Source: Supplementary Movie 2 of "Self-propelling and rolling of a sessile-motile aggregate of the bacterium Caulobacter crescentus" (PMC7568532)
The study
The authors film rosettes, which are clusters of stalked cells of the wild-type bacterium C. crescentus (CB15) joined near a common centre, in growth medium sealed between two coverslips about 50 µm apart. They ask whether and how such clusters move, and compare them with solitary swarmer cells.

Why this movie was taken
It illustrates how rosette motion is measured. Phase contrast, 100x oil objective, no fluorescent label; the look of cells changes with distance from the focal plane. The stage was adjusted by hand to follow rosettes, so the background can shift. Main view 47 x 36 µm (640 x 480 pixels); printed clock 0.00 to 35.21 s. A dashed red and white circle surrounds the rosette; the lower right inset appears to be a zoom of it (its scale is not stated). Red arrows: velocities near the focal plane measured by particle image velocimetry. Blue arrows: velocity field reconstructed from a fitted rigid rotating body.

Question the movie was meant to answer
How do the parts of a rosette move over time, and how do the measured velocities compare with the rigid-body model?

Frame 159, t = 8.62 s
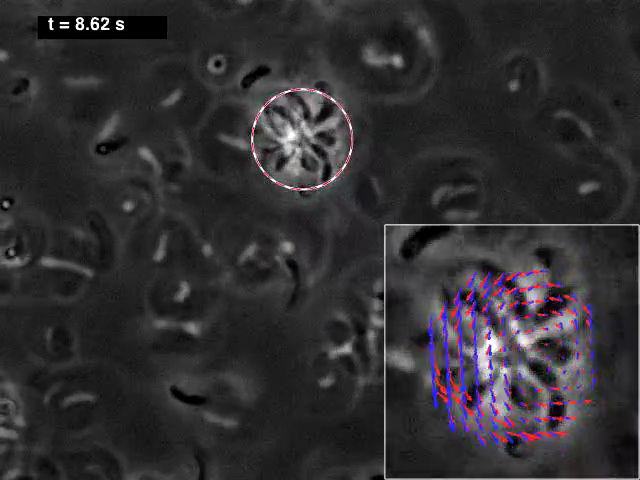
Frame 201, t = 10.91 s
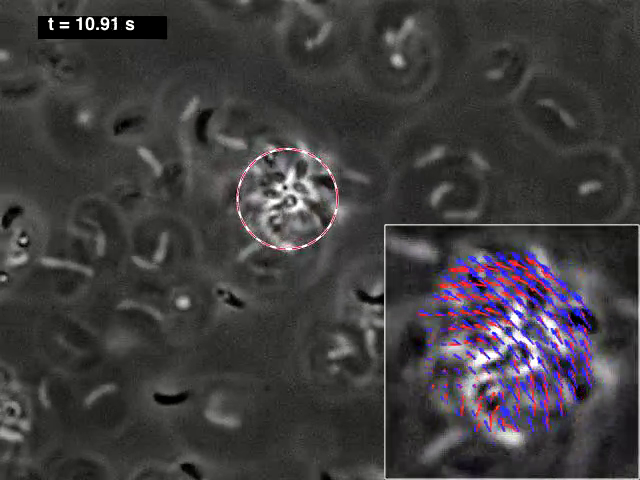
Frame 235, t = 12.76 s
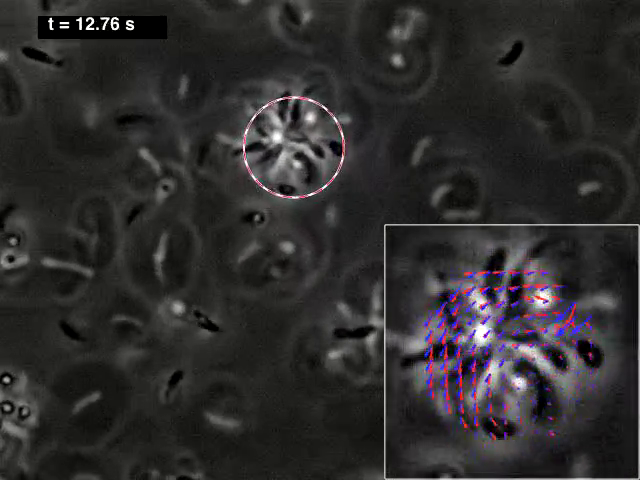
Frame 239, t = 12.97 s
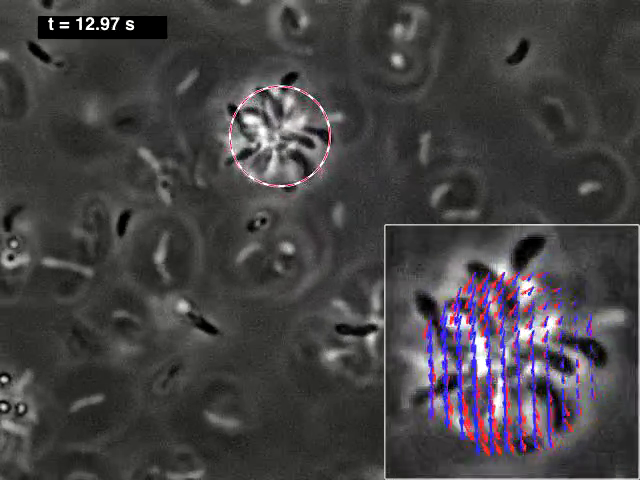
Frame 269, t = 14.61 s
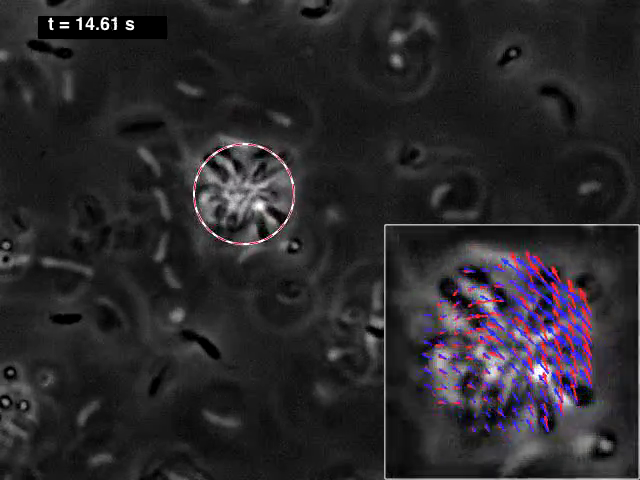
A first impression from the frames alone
The drawn rigid-body field is often one-directional and patchy, which a flat rigid rotation plus drift cannot produce. Seen: at 11.12 s the model arrows are nearly all vertical and shrink across the body, with almost no sideways motion at the upper and lower rims. At 30.86 s they are large only in a patch on the left flank. At 18.65, 19.08 and 15.04 s single large model arrows sit beside scattered measured outliers. Established: in one plane a rigid spin varies linearly with position and must pair a vertical gradient with an equal and opposite sideways one. Inference: each grid point may have its own fitted depth. An in-plane rotation axis would then let every point move freely along one shared direction, giving this unidirectional, patchy look. If so, the close match between measured and model arrows is partly built in and is a weaker test of colony rigidity than it appears. The notes record the misses but not this shared pattern.

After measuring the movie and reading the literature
Rosette rotation model lets every point choose depth
The arrows said to show a bacterial cluster turning as one rigid ball match the measured motion partly because the published fit lets every measured point choose its own depth, so the match is a weak test of whether the cluster is really rigid.

Not tested here: whether rosettes deform, and how large any bias is in the paper's data. Those need the raw PIV fields. What follows concerns one rosette in one movie.

Caulobacter rosettes are clusters of stalked cells glued at a common centre, and the study infers how they tumble from one camera. The movie overlays measured velocities (red) with a rigid-body reconstruction (blue). The first reader noticed that blue arrows often point one way and are large only in patches, and guessed that each point was given its own depth.

The pattern is real and plain by eye at several moments. I read the arrows back from 89 frames. The telling test is local: where red and blue visibly disagree, blue still copies red's local departures along one shared direction, r = 0.58 over 938 node pairs, above the shuffled value in 67 of 72 frames. Synthetic fields passed through the same reader give 0.76 for the paper's formula and 0.17 for one smooth depth profile. Three other tests failed their controls and are not used: the fit to a shared direction, the residual direction, and blue ignoring red across that direction. My reader also makes true flat fields look 22% wrong.

The supplement then settles the cause. Equations S16-S21 give every point a depth computed from its own velocity, with one shared in-plane axis, and Supplementary Fig. 4d plots that uneven depth surface. The reader's inference is correct, and the mechanism is openly published.

What the paper does not appear to say is what this costs. Rigidity is assumed from stalk and holdfast stiffness, and I found no goodness-of-fit or held-out check in the passages read. In simulation the formula explains 56% of the squared length of pure random vectors, so the match is partly automatic, and outlying velocities raise the in-plane rate from 1.10 to 1.27 (5% outliers) or 1.43 (10%). The slipping ratio in Fig. 3 divides by that rate, so such errors would push it down. That is inference, and its sign would not undermine the authors' claim of unexpectedly strong rolling.

My own tracking of the plain view was too noisy to test rigidity; its best quarter of frame pairs fitted a simple rigid spin well. Movies 3 and 4 carry no arrows. A related single-camera method, PMC6187528, fixes depth by a sphere instead. I found no published critique of this fit.

Verdict: a correct and useful reading note about a disclosed fitting method, not a biological discovery.

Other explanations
1. Flat spin plus drift, or one smooth depth profile: unlikely (about 2%). The smooth control gives r = 0.17 and 4.2 px, the movie 0.58 and 2.0 px, and the supplement states otherwise.
2. Compression or arrow-reading artefact: it changes the numbers (true flat fields look 22% wrong) but not the pattern, which is visible by eye and written in the equations (about 1%).
3. Real deformation hidden by the fit (flexing cells, a swinging daughter): possible, not shown. Red outliers often lie at the rim or near bright neighbours (by eye), where PIV errors are equally likely.
4. Physically real depths: partly what the authors intend. With depth spread 1.4 µm and R = 4.0 µm a median 9% of implied depths fall outside the sphere; a control with all depths inside reads 0.8%. But for synthetic paper-formula fields the reader gives 8% where the truth is 43%, so this measure is unreliable and I draw no conclusion.

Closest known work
Nearest: PMC7568532 (the source, opened) gives the same formula and plots the depths. What is left as new is only the caveat that the arrow match is a weak test of rigidity and that PIV outliers enter the rotation rate. PMC6187528 (opened): 3D rotation of single cells from one camera's optical flow. Same: one camera, rigid sphere, projected velocities. Different: depth is fixed by the sphere equation, not free per point; it says the mapping relies on the sphere assumption without other information. PMC9568603 (opened): Caulobacter on beads; the passages read do not use this reconstruction. Searches found no critique or reanalysis of the fit. That free depth plus one rotation fits any motion along one direction is, from general knowledge, the familiar depth ambiguity of structure from motion.

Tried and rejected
- Arrow-pixel orientation coherence cannot separate shared direction from drift; dropped. The first grid finder there failed and was redone.
- Residual direction: the mechanism predicts red-minus-blue across the shared direction; instead 81% of large differences lay along it. The synthetic paper formula gives 78% by reading errors alone, so the test is void.
- Shared-direction fit as proof: void, true flat fields also fit it.
- Blue ignoring red across the shared direction: void, the smooth control does the same.
- Depths outside the sphere: reader unreliable (8% read, 43% true in synthetic fields).
- Quadratic surface leaving 81% of blue's along-direction variation: inflated by reading errors, not used.
- My own block matching on the un-arrowed main view (154 frame pairs, 0.109 s apart), the reader's proposed held-out refit in rough form: held-out unexplained share, median 0.73 for flat spin plus drift and 0.75 with a fixed spherical cap; cap beat flat in 40% of pairs. The best quarter had 0.29 or less, so some epochs do fit a simple rigid spin. In-sample, shared direction left 13%, and 28% even after vectors were scrambled between nodes. Matching noise is large, so this neither supports nor refutes rigidity. A proper refit on the authors' PIV data could not be run.

